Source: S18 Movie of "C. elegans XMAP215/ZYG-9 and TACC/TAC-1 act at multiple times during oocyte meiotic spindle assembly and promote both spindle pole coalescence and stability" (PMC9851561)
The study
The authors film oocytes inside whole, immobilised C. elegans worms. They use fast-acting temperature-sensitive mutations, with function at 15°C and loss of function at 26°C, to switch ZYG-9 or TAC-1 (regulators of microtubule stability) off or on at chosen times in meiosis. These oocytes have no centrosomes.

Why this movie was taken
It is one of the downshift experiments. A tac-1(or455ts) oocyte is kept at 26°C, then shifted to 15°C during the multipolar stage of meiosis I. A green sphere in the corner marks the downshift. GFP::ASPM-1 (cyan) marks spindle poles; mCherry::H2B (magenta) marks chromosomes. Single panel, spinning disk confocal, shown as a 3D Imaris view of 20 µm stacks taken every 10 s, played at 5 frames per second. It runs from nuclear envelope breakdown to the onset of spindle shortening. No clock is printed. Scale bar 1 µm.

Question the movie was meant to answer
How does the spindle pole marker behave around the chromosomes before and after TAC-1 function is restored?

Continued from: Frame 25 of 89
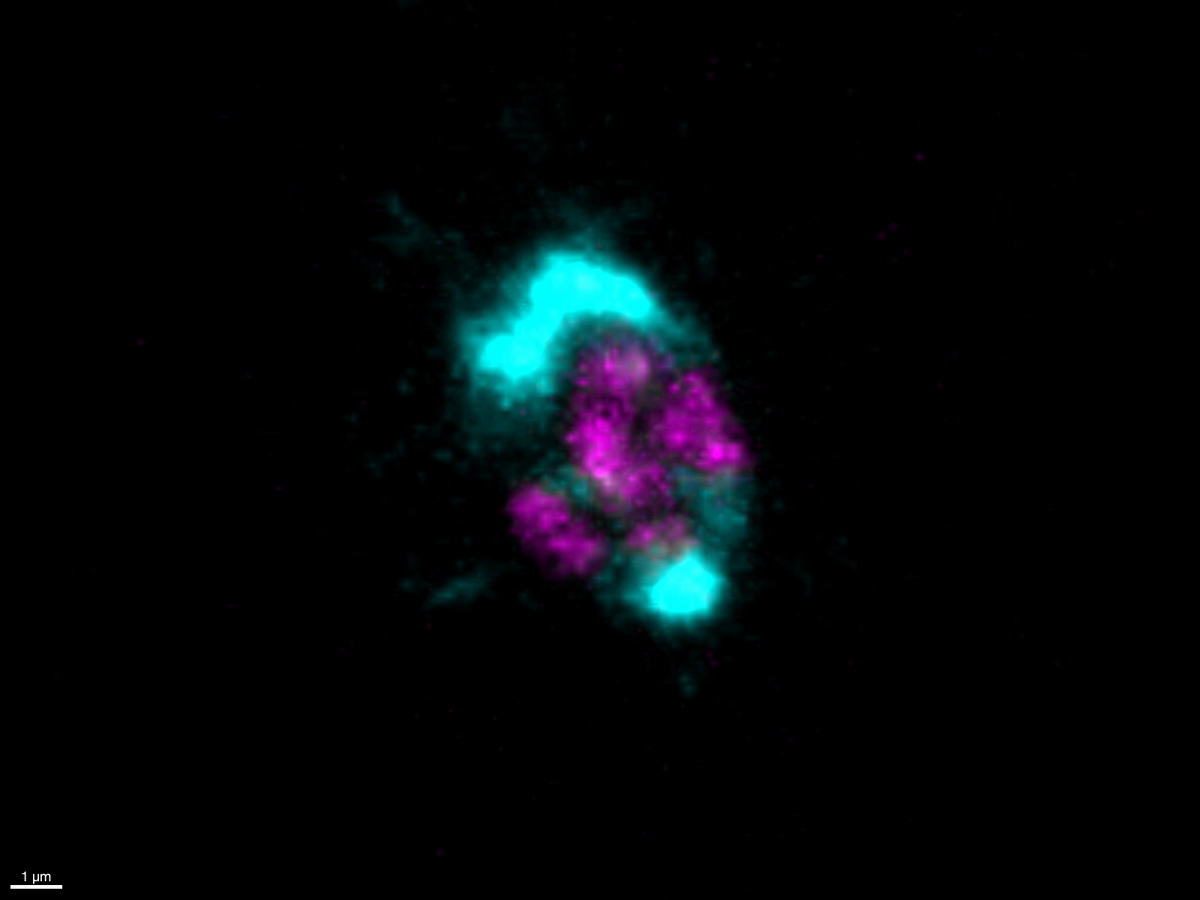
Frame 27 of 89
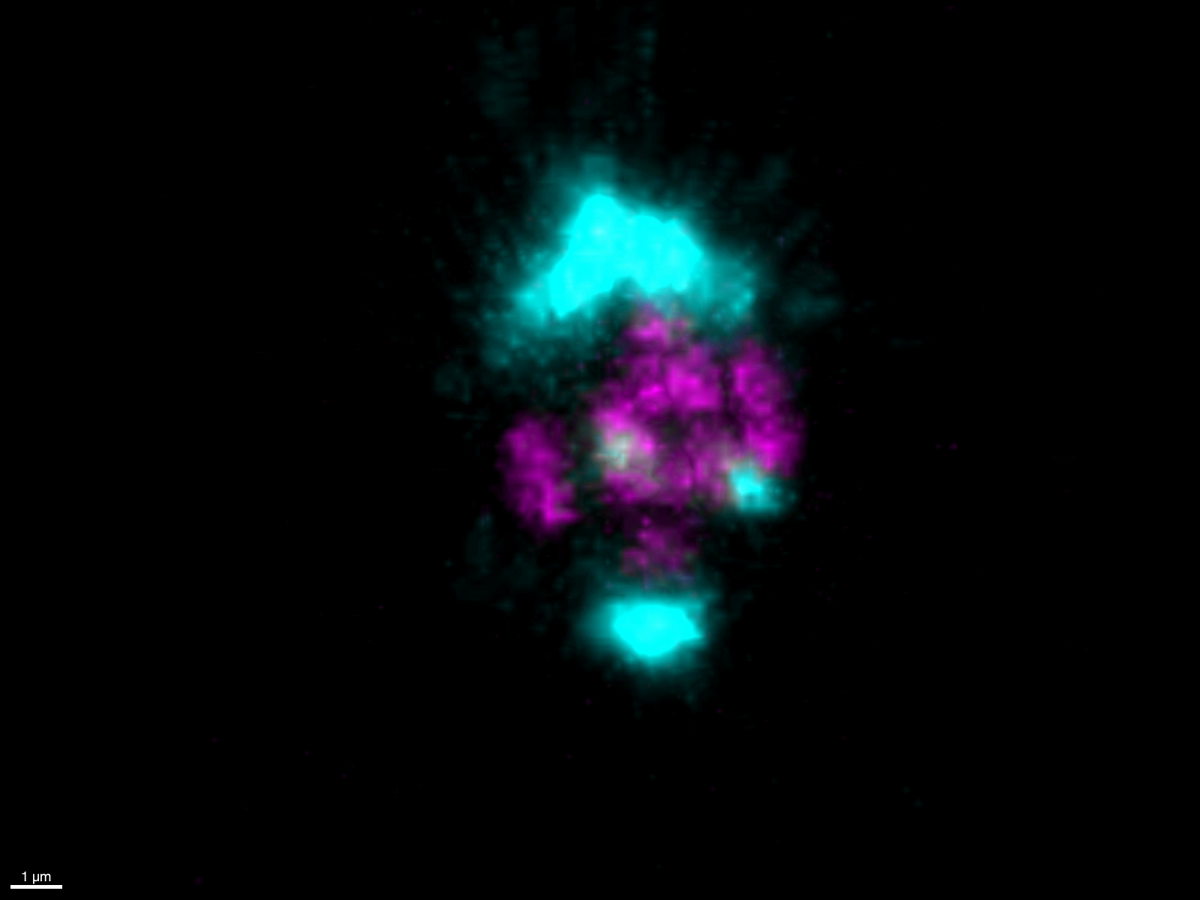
The spindle has returned to a more clearly multipolar state, as a small third ASPM-1 focus forms among the bivalents. It arises from the faint ASPM-1 on the flank near the compact pole, which condenses over 20 s into a bright spot beside one bivalent. This is probably a local cluster of microtubule minus ends that neither main pole has captured. A weaker ASPM-1 patch persists across the group, near the outlying bivalent.

The broad pole's two lobes draw into one tent-shaped mass, so they were not starting to split, as I had considered. A separate spot appears on its shoulder after 10 s and then becomes a diffuse fringe, perhaps by merging, though rotation could hide it.

The projected pole separation rises from about 6 to 7 µm, only in the last 10 s. The bivalents also appear larger and more spread, so tilt or motion may explain this better than elongation. With no downshift marker, the extra focus formed while TAC-1 was presumably still impaired.

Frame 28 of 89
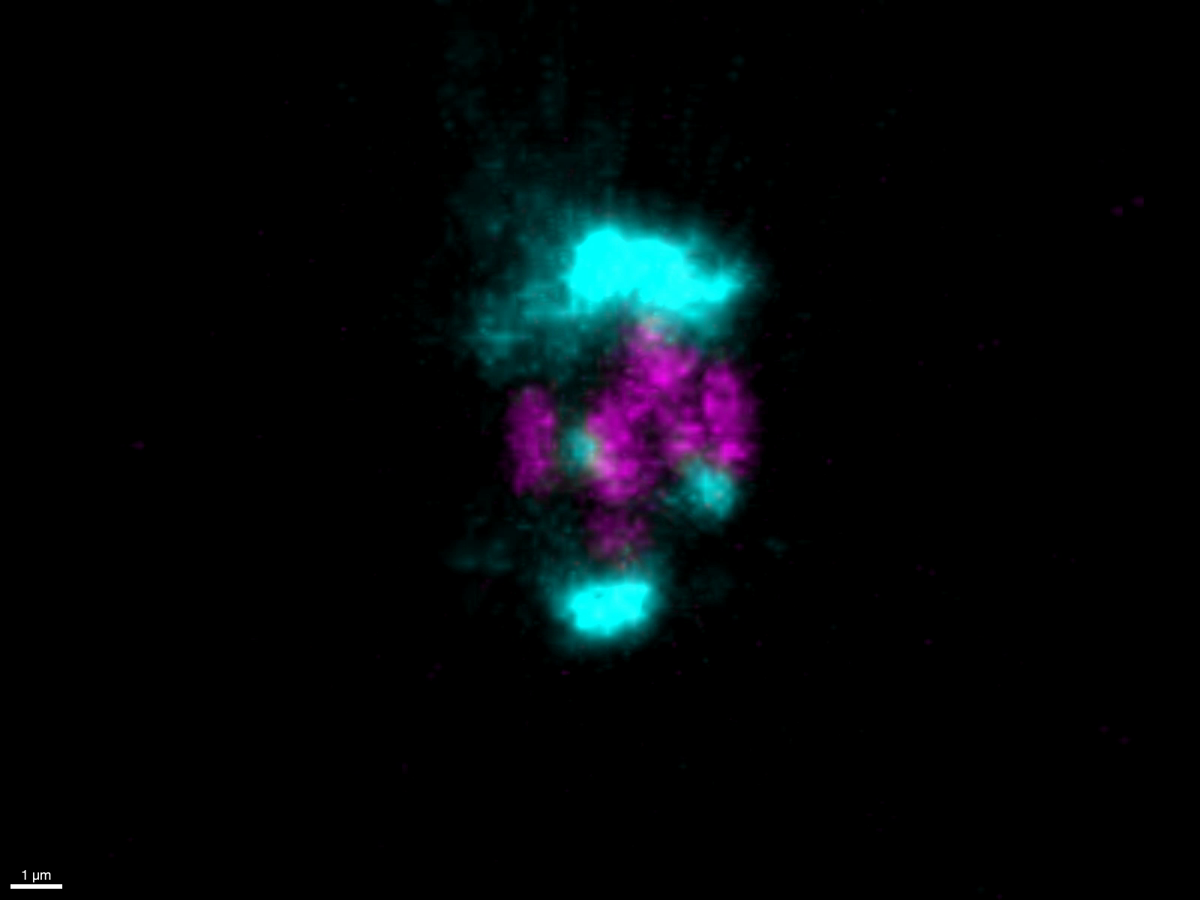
The spindle stays multipolar, with two ASPM-1 clusters among the bivalents that neither main pole has absorbed. The patch that overlapped a bivalent 10 s ago now sits in the gap between it and the outlying bivalent, so it is probably a separate group of minus ends between chromosomes. The flank focus persists beside its bivalent but is dimmer and less compact. It may be loosening, although one time point cannot exclude a change in depth or motion.

The broad pole has flattened from a tent into a bar, and its former shoulder fringe is now a bright extension continuous with it. This fits the earlier idea of merging, but a turn of the spindle could also produce the new outline. Projected pole separation falls back from about 7.4 to 6.6 µm as the chromosome group narrows, which supports tilt or motion rather than elongation in the previous step.

The bivalents remain unaligned, and with no downshift marker TAC-1 is presumably still impaired.

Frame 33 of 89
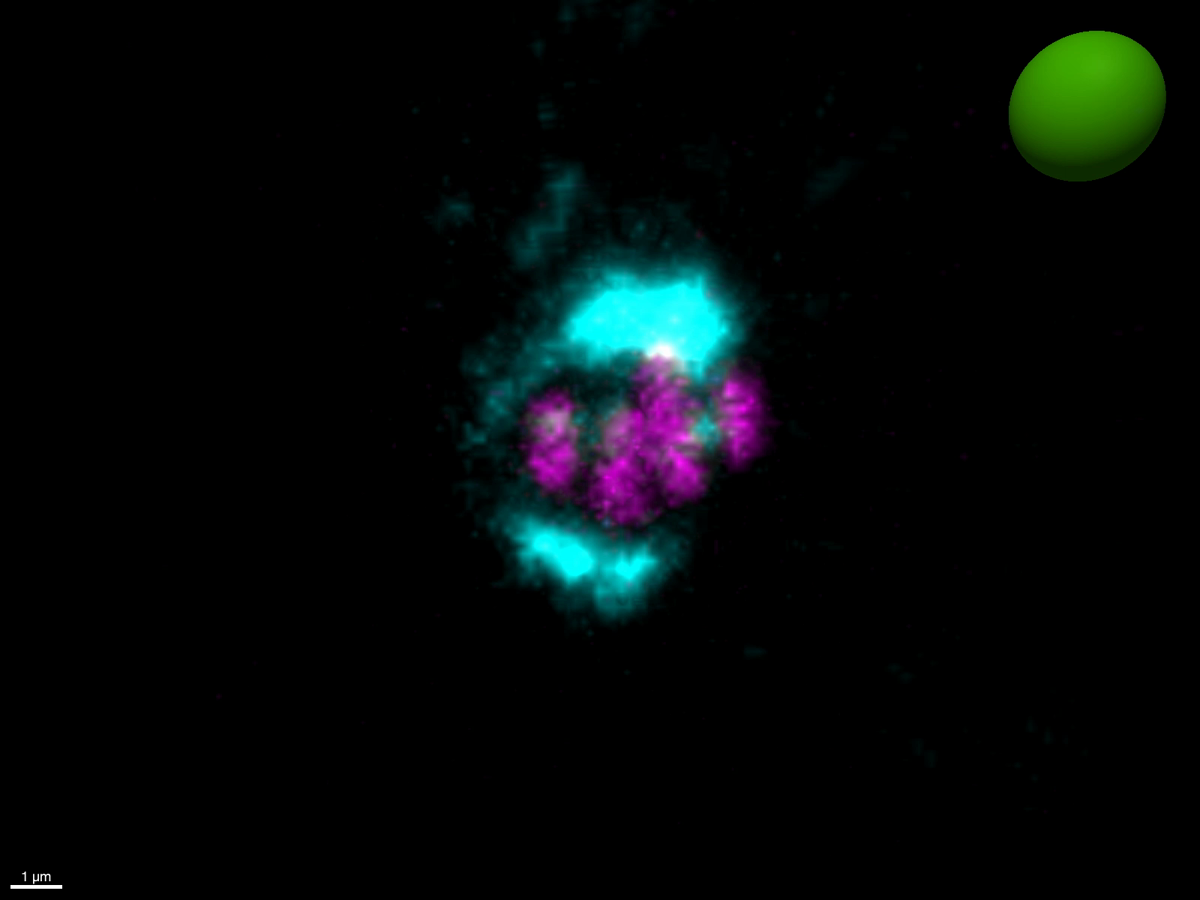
Function-permitting temperature has now been reached: the downshift marker appears partway through the interval, so TAC-1 has had only about 20 s at 15°C, and no clear rescue of the poles is visible. The spindle in fact looks less focused at its formerly compact pole. That pole stays tight until the shift, then widens and develops a tail, and now shows two ASPM-1 lobes. It may be loosening, perhaps as microtubules respond to cooling, or it may always have held two foci that lay one behind the other.

Tilt is a strong contender, because projected pole separation falls from about 6.4 to 4.7 µm after the shift while the chromosome group also flattens along that axis. This is therefore not convincing spindle shortening. The flank focus had already dimmed before the shift, and only weak ASPM-1 remains among the bivalents, so its loss cannot be credited to TAC-1. The opposite pole stays broad, with one bivalent against it, and the chromosomes remain unaligned.

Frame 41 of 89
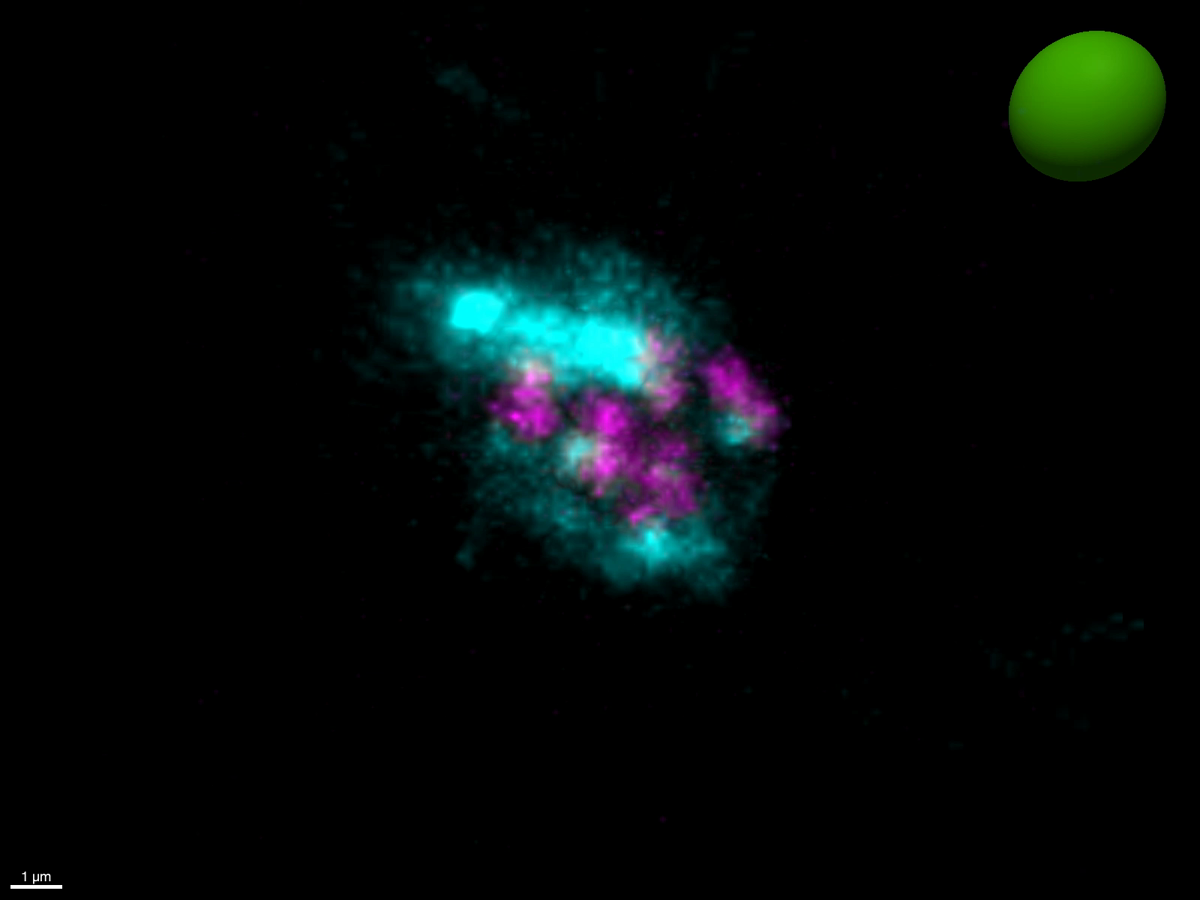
The spindle is losing its tight poles about 90 s after the downshift, as ASPM-1 spreads out rather than disappearing. Total ASPM-1 signal stays nearly level, but the share in bright pole material drops from about 55% to 40%, and faint ASPM-1 comes to surround much of the chromosome group. The formerly compact pole loses its two lobes within 10 s, spreads into a bar and then fades to a diffuse arc with only a small bright patch, so real loosening now looks likelier than two foci being revealed by tilt. Minus ends may be redistributing as microtubules adjust to cooling and returning TAC-1. A control oocyte shifted down in the same way shows no comparable fall in its bright share, although it had no compact poles to lose.

The poles also come to lie closer, from about 4.8 to 4 µm apart, while the chromosome group does not shrink; compaction or an end-on turn could explain this. The broad pole first narrows, then within 10 s appears as a bar nearly 4 µm long with a distinct focus at its far end. The bivalents shift simultaneously, so rotation probably exposed an already elongated or double pole.

A small ASPM-1 cluster stays with the outlying bivalent as it moves, suggesting a persistent local attachment. The bivalents remain unaligned, and bipolarity has not yet been rescued.

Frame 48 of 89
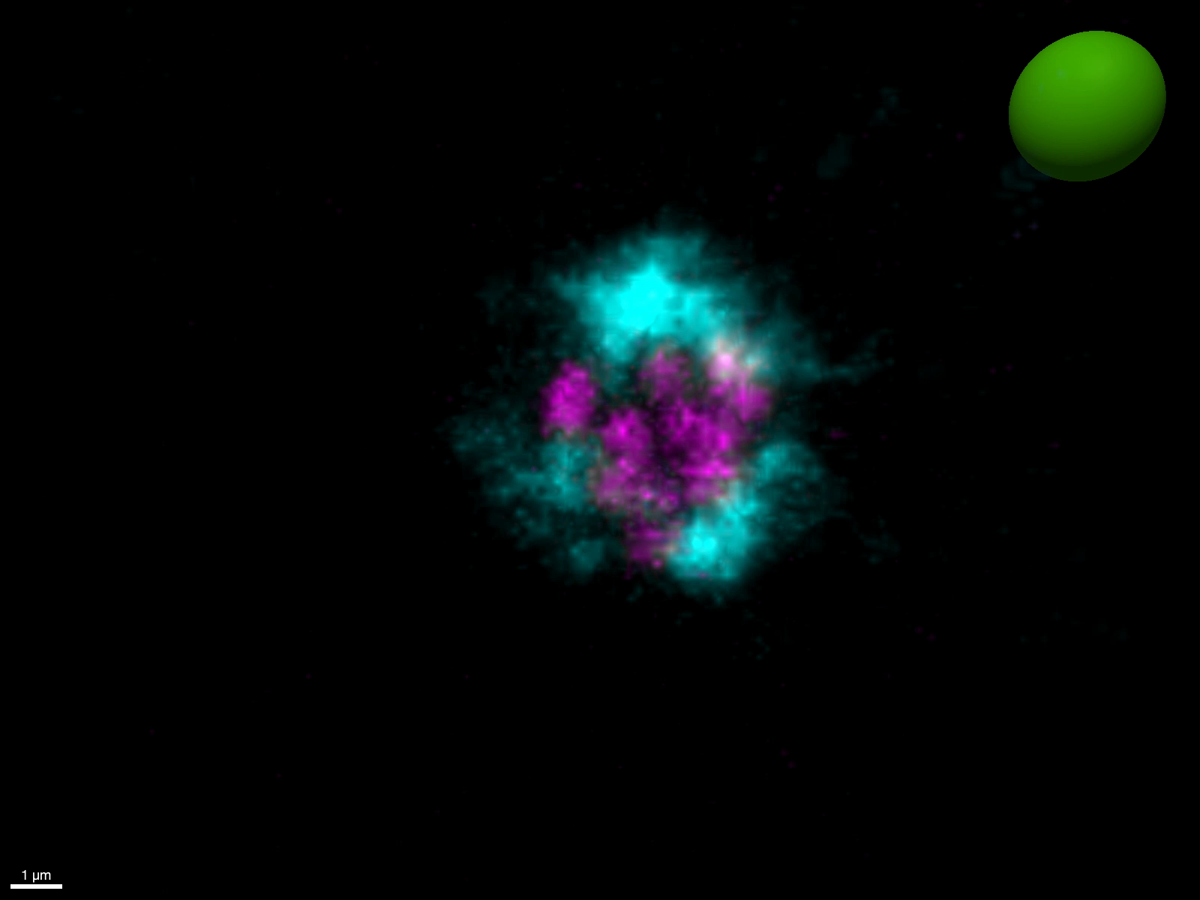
The spindle is moving back toward two poles, roughly 150 s after the downshift. The double pole's two ASPM-1 foci draw closer over the first 20 s, then one comes to dominate, and by the end they form a single, still ragged mass. Tilt could hide one focus behind the other, but most bivalents keep their relative positions during much of this change, which favours real coalescence, probably by motors gathering minus ends.

The opposite pole is also reforming: its diffuse arc brightens over the last 20 s into a distinct focus. The cluster beside the outlying bivalent separates from it and joins a band running into this focus, so the persistent attachment I suggested earlier now looks unlikely. That bivalent ends closer to the others.

Diffuse ASPM-1 still lies on the other flank, and the bivalents are not aligned. The timing fits returning TAC-1 activity, but foci also merged before the shift, so this alone does not prove rescue.

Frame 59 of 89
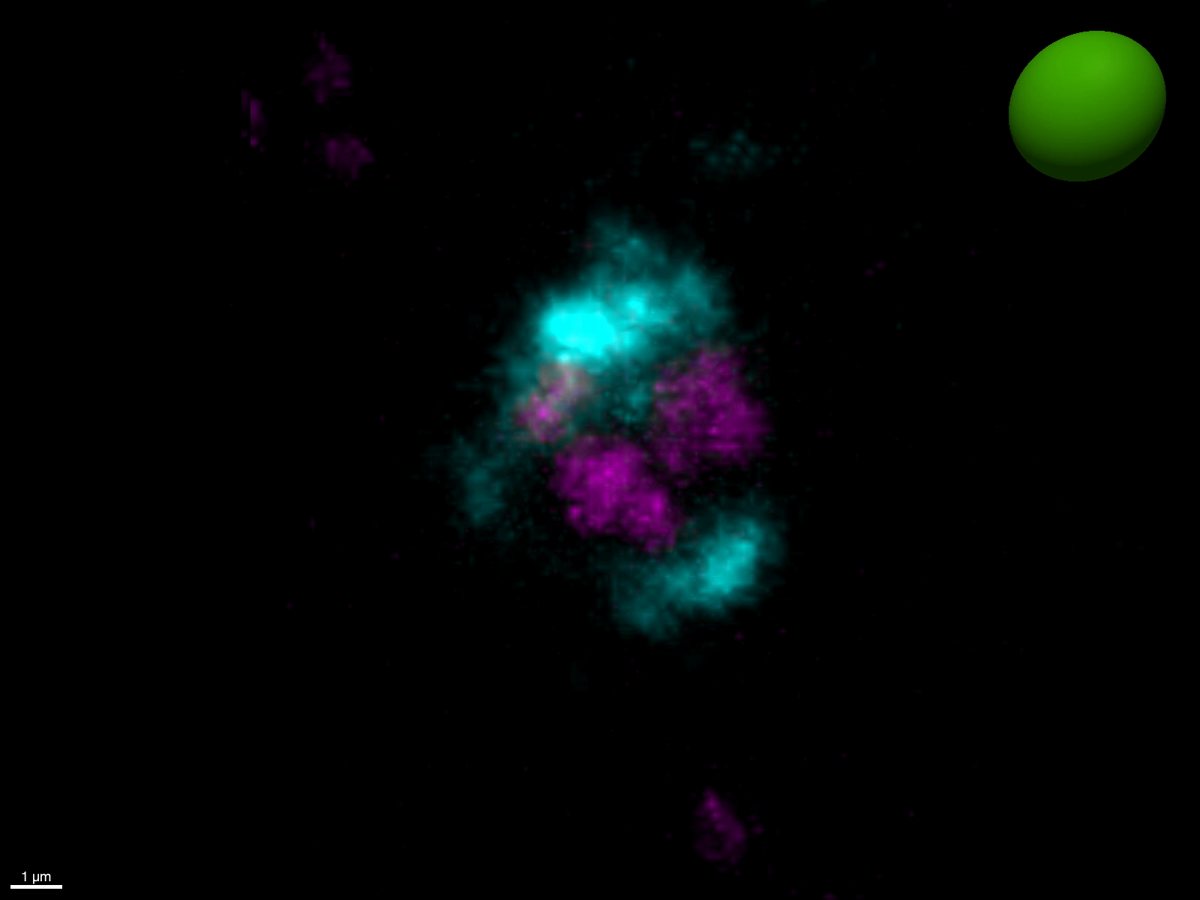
The spindle is becoming more clearly two-poled about 260 s after the downshift, as stray ASPM-1 is lost or drawn into the main poles. A small separate focus beside the larger pole appears about 40 s into the interval and soon becomes part of its fringe. ASPM-1 between this pole and the nearby bivalents follows, joining the pole by about 70 s, consistent with motors gathering minus ends. The far flank keeps only a faint trail. Focusing is incomplete, because the larger pole has widened again in the latest time point and the opposite pole remains a bar or crescent.

The bivalents separate into three groups and leave a gap beside the smaller pole. Two groups now lie near mid-spindle, while the lone bivalent stays against the larger pole. This suggests partial congression, although rotation may contribute. Pole separation lies between about 4 and 5.3 µm and is greatest at the end, so there is no shortening. The sustained consolidation fits returning TAC-1 activity better than a passing merger, but is not proof. Distant H2B bodies are probably sperm nuclei.

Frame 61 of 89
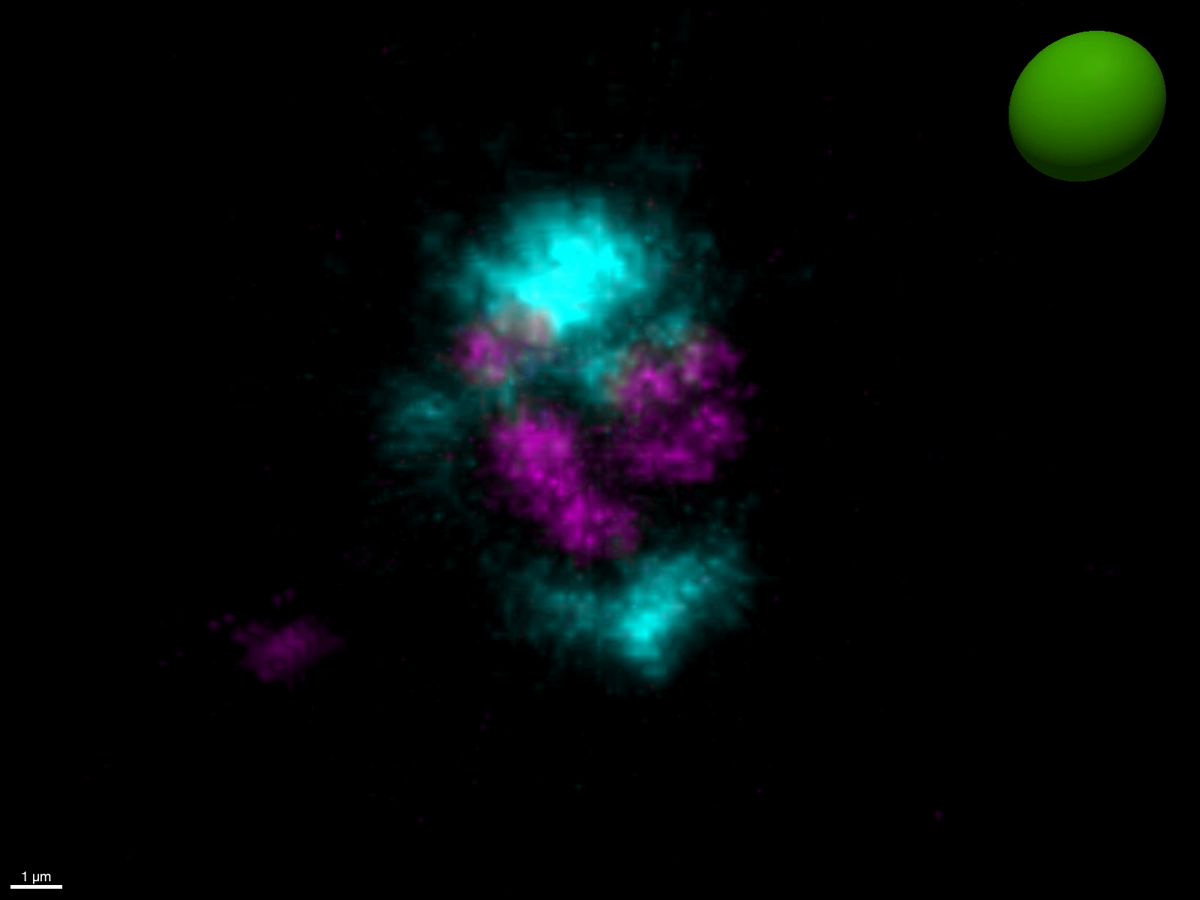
The spindle holds its two-poled layout about 280 s after the downshift, and the larger pole recovers from its brief widening. Its ASPM-1 first spreads evenly along a broad cap, then within 10 s forms one dense mass with a diffuse halo. The smaller pole stays broad, but its brightest part now tapers away from the chromosomes, as expected if microtubule minus ends are beginning to converge there.

Gathering is incomplete. ASPM-1 persists on the far flank and appears brighter between the larger pole and the nearby bivalents, so the earlier clearing of that region was not final.

Projected pole separation rises from about 5.3 to 6.7 µm, mostly in the last 10 s. The chromosome group enlarges by a similar proportion and looks less sharp, so a change in depth or motion probably accounts for most of this rather than true elongation. The lone bivalent remains against the larger pole, so congression has not visibly advanced. Sustained bipolarity still fits returning TAC-1 activity.

